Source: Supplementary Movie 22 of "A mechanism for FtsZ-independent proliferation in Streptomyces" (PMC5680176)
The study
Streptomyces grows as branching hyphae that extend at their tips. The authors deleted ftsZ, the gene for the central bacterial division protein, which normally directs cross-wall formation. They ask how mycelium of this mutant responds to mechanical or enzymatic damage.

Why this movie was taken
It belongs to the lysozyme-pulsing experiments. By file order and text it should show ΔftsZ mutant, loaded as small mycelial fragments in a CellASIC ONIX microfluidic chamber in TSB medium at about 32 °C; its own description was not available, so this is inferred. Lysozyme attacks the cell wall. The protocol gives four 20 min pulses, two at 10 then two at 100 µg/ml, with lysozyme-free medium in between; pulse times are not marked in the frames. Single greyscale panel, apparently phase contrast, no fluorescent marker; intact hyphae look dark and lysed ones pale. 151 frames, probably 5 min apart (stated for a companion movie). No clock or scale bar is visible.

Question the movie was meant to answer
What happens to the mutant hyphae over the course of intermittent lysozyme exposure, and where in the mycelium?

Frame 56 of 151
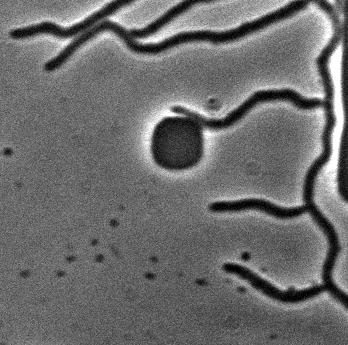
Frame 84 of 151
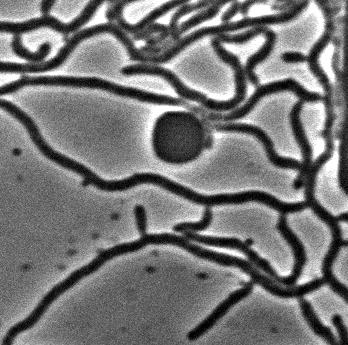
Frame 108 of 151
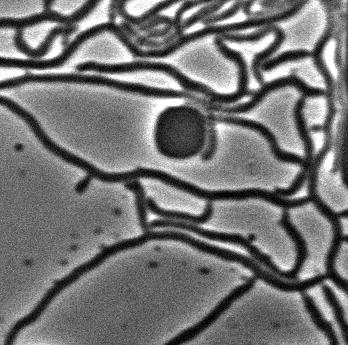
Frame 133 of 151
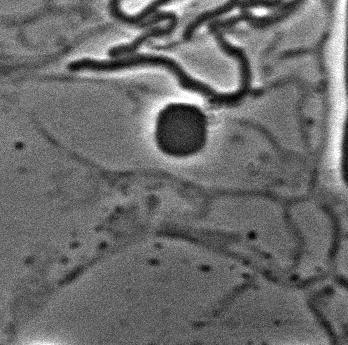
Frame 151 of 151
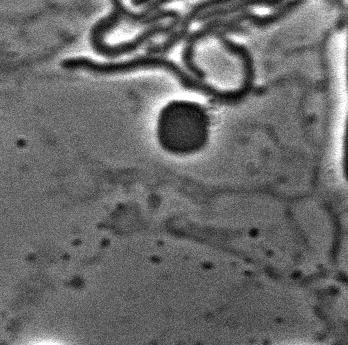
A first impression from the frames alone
The one tip seen to restart before the burst belongs to the surviving tangle. Seen: after the shared halt near frame 89, a tangle tip is reported to creep forward from about frame 120. That tip survives the burst at frames 122-126, while most still-arrested hyphae empty. This sits badly with the summary's idea that renewed growth strains weak tips and bursts them. Inference: survivors may be compartments that had already repaired or altered their wall, so recovery before the second insult predicts survival. It is only one tip.

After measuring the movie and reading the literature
Hyphal tips restart growth before their neighbours burst
In one lysozyme movie of a mycelium lacking cross-walls, four of four tips that began growing again during a shared halt survived the burst that emptied nine of nine tips that had stayed still, but other movies of the same experiment include restarted pieces that burst, so restarting is not a reliable sign of survival.

What cannot be tested comes first: there is no marker of membrane, turgor or diffusion, pulse times are not logged, and restart as a general predictor of survival fails in sister movies.

Streptomyces without FtsZ makes few or no cross-walls, so its mycelium should act as one compartment. In Movie 22 growth stops together near frame 89 and the field is almost still until about 119. The upper left empties at frame 123, most of the rest by 125.

The first reader saw one tangle tip creep before this burst and survive. That is real: after registration it holds at 24-25 px to frame 120, reaches 30 px at 123, and keeps growing. Neighbouring hyphae cancel in difference maps while this tip does not. But it is not the only one. The long hypha joined to the loop creeps from about frame 109, a tip at the top right of the tangle from about 114, a fourth from about 115 by kymograph. Restarted tips: 4 of 4 survive. Traced arrested tips: 0 of 9. The four are probably two or three compartments.

Movie 24 is the one close repeat: a tip advances about 19 px between frames 94 and 106 in an almost still field, and its hypha is the final dark survivor. A second, re-darkened piece there later paled.

The other movies cut the claim down. In Movie 23 a creeping tip's hypha outlives the 107-112 wave but pales near 118, another site that changed at frames 86-94 is gone by 108, and the final survivor did not visibly restart. In Movies 20 and 25, pieces growing before the first wave outlive it and die later; final survivors clearly regrow only around or after it. Restart is therefore associated with outliving the next burst in these few cases, not with lasting resistance.

The best explanation, inferred, is isolation: a sealed piece can regain turgor and grow, while hyphae sharing the damaged compartment stay halted and empty together. Prior wall repair is untested. Width and darkness did not separate survivors beforehand.

The paper supplies the ingredients: single-step lysis, turgorless-looking halted colonies, survivors bounded by tip and branch, with stills in Fig. 3a and Supplementary Fig. 5b. Its model puts parent lysis before resealing. What is left as new is timing: in Movie 22 restart comes about 5-70 min before the visible lysis. This is a modest refinement of a published result.

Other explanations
1. Wall already repaired or altered before a second insult (first reader): about 15%. For: restarted pieces often resist the next lysis. Against: they often die later; no pulse times. Untested; could coexist with sealing.
2. Coincidence of few compartments: about 15%. For: the survivors are 2-3 compartments, and Movie 23 has a counter-case. Against: the 4/4 against 0/9 split, and Movie 24.
3. Shielding by the tangle or lower local lysozyme: about 10%. For: T1, T3, T4 lie in the tangle. Against: T2 is at its edge beside hyphae that empty; dense tangle lyses in Movies 20 and 24.
4. A pre-existing barrier such as a cross-membrane: about 7%. Against: all tips halt together; the source authors rarely saw such structures. Not excluded.
5. Drift or sliding: under 3%. Against: neighbours cancel, growth continues after the burst.
6. Renewed growth strains tips and bursts them: not supported in Movie 22 (0 of 4 restarted tips burst; 9 of 9 still ones did), but the Movie 23 counter-case would fit it.

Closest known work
Nearest: PMC5680176 (opened; source). Same movie; survivors at branch points that regrow. Left as new: only the timing, restart before the parent's visible lysis, and the 4/4 against 0/9 split in one movie. PMC4909990 (opened): cross-membranes block GFP diffusion in 29% of 91 FRAP experiments and are proposed to stop ftsZ mutants bleeding to death; different species, no lysozyme or regrowth timing in passages read. PMC4990651 and PMC8748795 (abstract openings only): subcompartments in young hyphae; sepX mutants without cross-walls. Five searches showed no paper scoring restart against survival.

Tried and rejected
'Only one tip restarts': rejected, four do. Drift or sliding: rejected. Width or darkness as an early sign of recovery: no clean separation. Restart as a predictor of final survival: rejected (Movies 20, 23, 25). Restart as a sure predictor of surviving the next wave: rejected after the Movie 23 site near (300,180). Automatic tracking of T3 and two arrested tips failed; the Movie 24 tracker is meaningless after frame 106, when the tip meets its neighbour.

